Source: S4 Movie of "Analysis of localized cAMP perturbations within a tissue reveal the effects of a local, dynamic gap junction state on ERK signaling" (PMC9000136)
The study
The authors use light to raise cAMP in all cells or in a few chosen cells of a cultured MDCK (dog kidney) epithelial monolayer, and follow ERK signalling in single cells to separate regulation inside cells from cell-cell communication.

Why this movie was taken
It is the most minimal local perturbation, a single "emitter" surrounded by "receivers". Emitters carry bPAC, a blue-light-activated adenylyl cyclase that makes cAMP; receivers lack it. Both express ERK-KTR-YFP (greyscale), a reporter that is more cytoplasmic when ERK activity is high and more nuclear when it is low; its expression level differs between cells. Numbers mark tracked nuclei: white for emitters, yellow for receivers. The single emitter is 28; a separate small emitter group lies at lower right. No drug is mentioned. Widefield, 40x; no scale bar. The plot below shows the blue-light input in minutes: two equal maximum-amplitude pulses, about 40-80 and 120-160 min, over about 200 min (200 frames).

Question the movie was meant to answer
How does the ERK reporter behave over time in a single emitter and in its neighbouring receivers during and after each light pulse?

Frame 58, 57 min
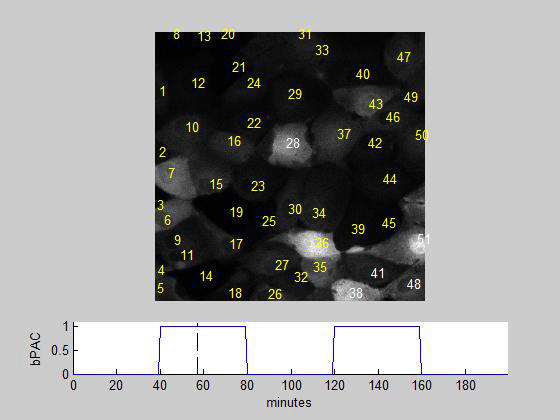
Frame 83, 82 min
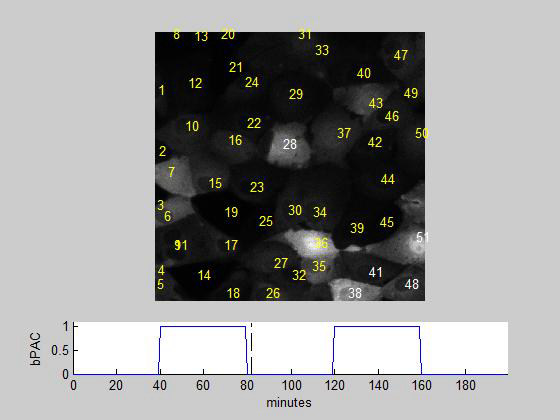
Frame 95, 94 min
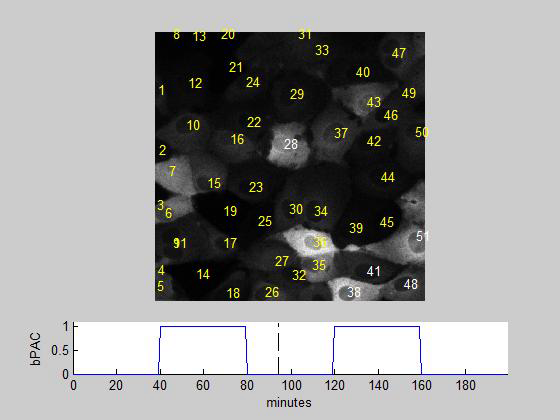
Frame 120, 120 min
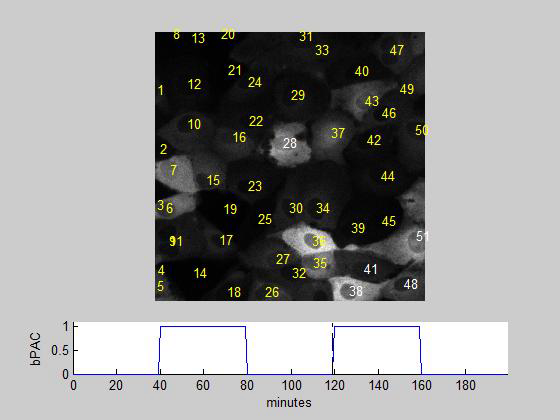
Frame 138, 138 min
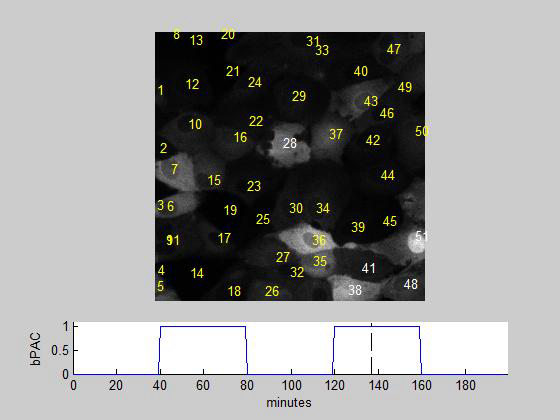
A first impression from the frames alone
A physical strand links receiver 36 to the emitter group and thins to beads as 36's light response weakens. Frames: a bright strand runs from the tip of 36 toward 51. It is a fairly broad wedge early, a spindle on a thread by the middle of the first pulse, and beads on a thread later. In the first pulse 36 goes all the way from a dark to a reporter-rich nucleus, with a lag behind the emitters. In the second pulse it only softens and recovers before light-off, although 51 still responds strongly. Inference: if the strand is a cytoplasmic bridge (for example a persisting division bridge) or a gap-junction-rich contact, cAMP could reach 36 through it and the supply could fall as it thins. It may equally be a squeezed edge of one cell with no continuity. The notes treat 36 only as touching the emitters.

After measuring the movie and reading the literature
Beaded cell tip does not explain fading response
One kidney cell beside light-driven cells responds fully to the first light pulse and only briefly to the second; the beaded strand next to it looks like the pinching tip of a driven cell, and its changes do not line up in time with the weaker response, whose cause was not tested.

The tests that would settle this (exchange along the strand, cutting it, connexin or midbody staining, cAMP imaging) cannot be run on these files. What follows is one strand and one receiver in one movie.

Seen: receiver 36 behaves differently in the two pulses. Its reporter ratio climbs from 0.66 to 1.49 and is at its peak when the first light goes off. In the second pulse it reaches only 0.89, about eight minutes in, and is back at baseline before light-off. The two emitters measurable in both pulses, 38 and 48, do not weaken (2 of 2).

Seen: the strand is real and goes from wedge to spindle to bead. But at the first frame the wedge is open to emitter 51 and joined to 36 only by a dim line. It is best read as 51's tip, pinching off along emitter 41. That is inferred, and brightness does not help: the bead is nearer 36 in brightness and follows 36 slightly better than 51.

The timing does not fit a supply failing as the strand thins. The neck toward 51 had dimmed from 77 to 43 while 36 gave its full response, and was 60 then 48 in the second pulse. The neck toward 36 was not dimmer in the second pulse, 61-64 against 42-43, although rising background explains part of that. Two results lean the other way: within the second pulse the neck toward 51 falls together with 36's ratio (r +0.56), and the bead is smaller overall than in the first pulse.

A strand is also not required for contact, since 36 abuts emitter 41 directly. Nor is fading unique to 36: of four evaluable strandless receivers, two lost most of their peak rise (16 and 43), 10 lost a little and 29 kept it. None is a clean match. Cell 43 began from a raised baseline, and the authors' own trace for 16 shows a milder drop than mine, while their cell 22 responds more the second time. The reader's refutation test is therefore only partly met.

A similar beaded thread joins two emitters in one of three other movies, where it cannot feed a receiver.

The paper plots this experiment but not 36, and the passages read do not mention the strand. It proposes that gap-junction coupling differs between equal pulses. Changed ordinary coupling or receiver state is my best explanation, at about 0.6, untested. A connexin-bearing protrusion, known in other cells, is not excluded. What is new is one further receiver example of variable response.

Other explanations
1. Cytoplasmic or division bridge whose thinning cuts the cAMP supply: about 8%. For: a faint line joins 36 and the bead; the bead is smaller overall in pulse 2; the neck to 51 falls with 36's ratio in pulse 2 (r +0.56). Against: that neck was at least as dim during the full first response (43 vs 60 then 48); steep brightness steps last 200 min; a wider contact with 41 exists.

2. Gap-junction contact at the strand, changing state rather than width: about 12%. Untested; connexins were not imaged.

3. Receivers drift toward higher ERK activity or lower cAMP sensitivity without any coupling change: about 30%, and not separable here from part 2, which it overlaps. For: N/C after pulse 2 is below the first baseline in 36 (0.50 vs 0.64), 16 (0.68 vs 0.83), 10 (0.51 vs 0.66), 29 (0.65 vs 0.74) and 7 (0.64 vs 0.77). Against: higher in 43 (0.94 vs 0.77) and 35 (0.33 vs 0.22, contaminated by bright 36); 29 keeps its response.

4. Display, focus or bleaching artefact: about 5%. Cytoplasm dims during light in 36 and 51, but N/C is a ratio and 38 responds equally in both pulses.

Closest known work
Nearest: PMC9000136 (source, opened; passages read). Same movie and system; receiver responses need gap junctions and PKA, and coupling is proposed to differ between equal pulses. Left as new: only the description of one unplotted receiver (36) whose second response is small and ends before light-off while 2 of 2 measurable emitters stay strong, and of the strand beside it.
PMC3469499 (opened; passages read): neuron-astrocyte nanotubes with connexin 43, lifetime about 15 min, electrical and calcium coupling, breakage at one end. Similar idea of a thin coupled protrusion; different cells and signal, and function was tested.
PMC2823718 (opened; passages read): 8-Br-cAMP or forskolin raises gap-junction dye transfer in thymic epithelium; no strand or repeated pulses.
PMC6997949 (opened; passages read): review; nanotubes, cytonemes and bridges are hard to tell apart.
Search abstracts only: PMC5651011, PMC7994562.

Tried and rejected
Strand width as predictor of 36's response: FWHM flat, neck to 36 negatively correlated; the neck to 51 gave opposite signs in the two pulses, so neither neck is a consistent predictor. Bead brightness as a test of ownership: inconclusive, slightly toward 36. Weaker emitters in pulse 2: rejected for 38 and 48 only. Not counted as receivers: 37 (mitosis), 35 (ring contaminated by 36; rises 0.21 then 0.09), 7 (rises 0.22 then -0.05, but does not follow light-off and is remote from emitters), 39 and 45 (tracked but too dim for N/C). S3 receiver 22: box drifted off the nucleus, suggestive only. Positive control: the ring method recovers 38's two clear responses.

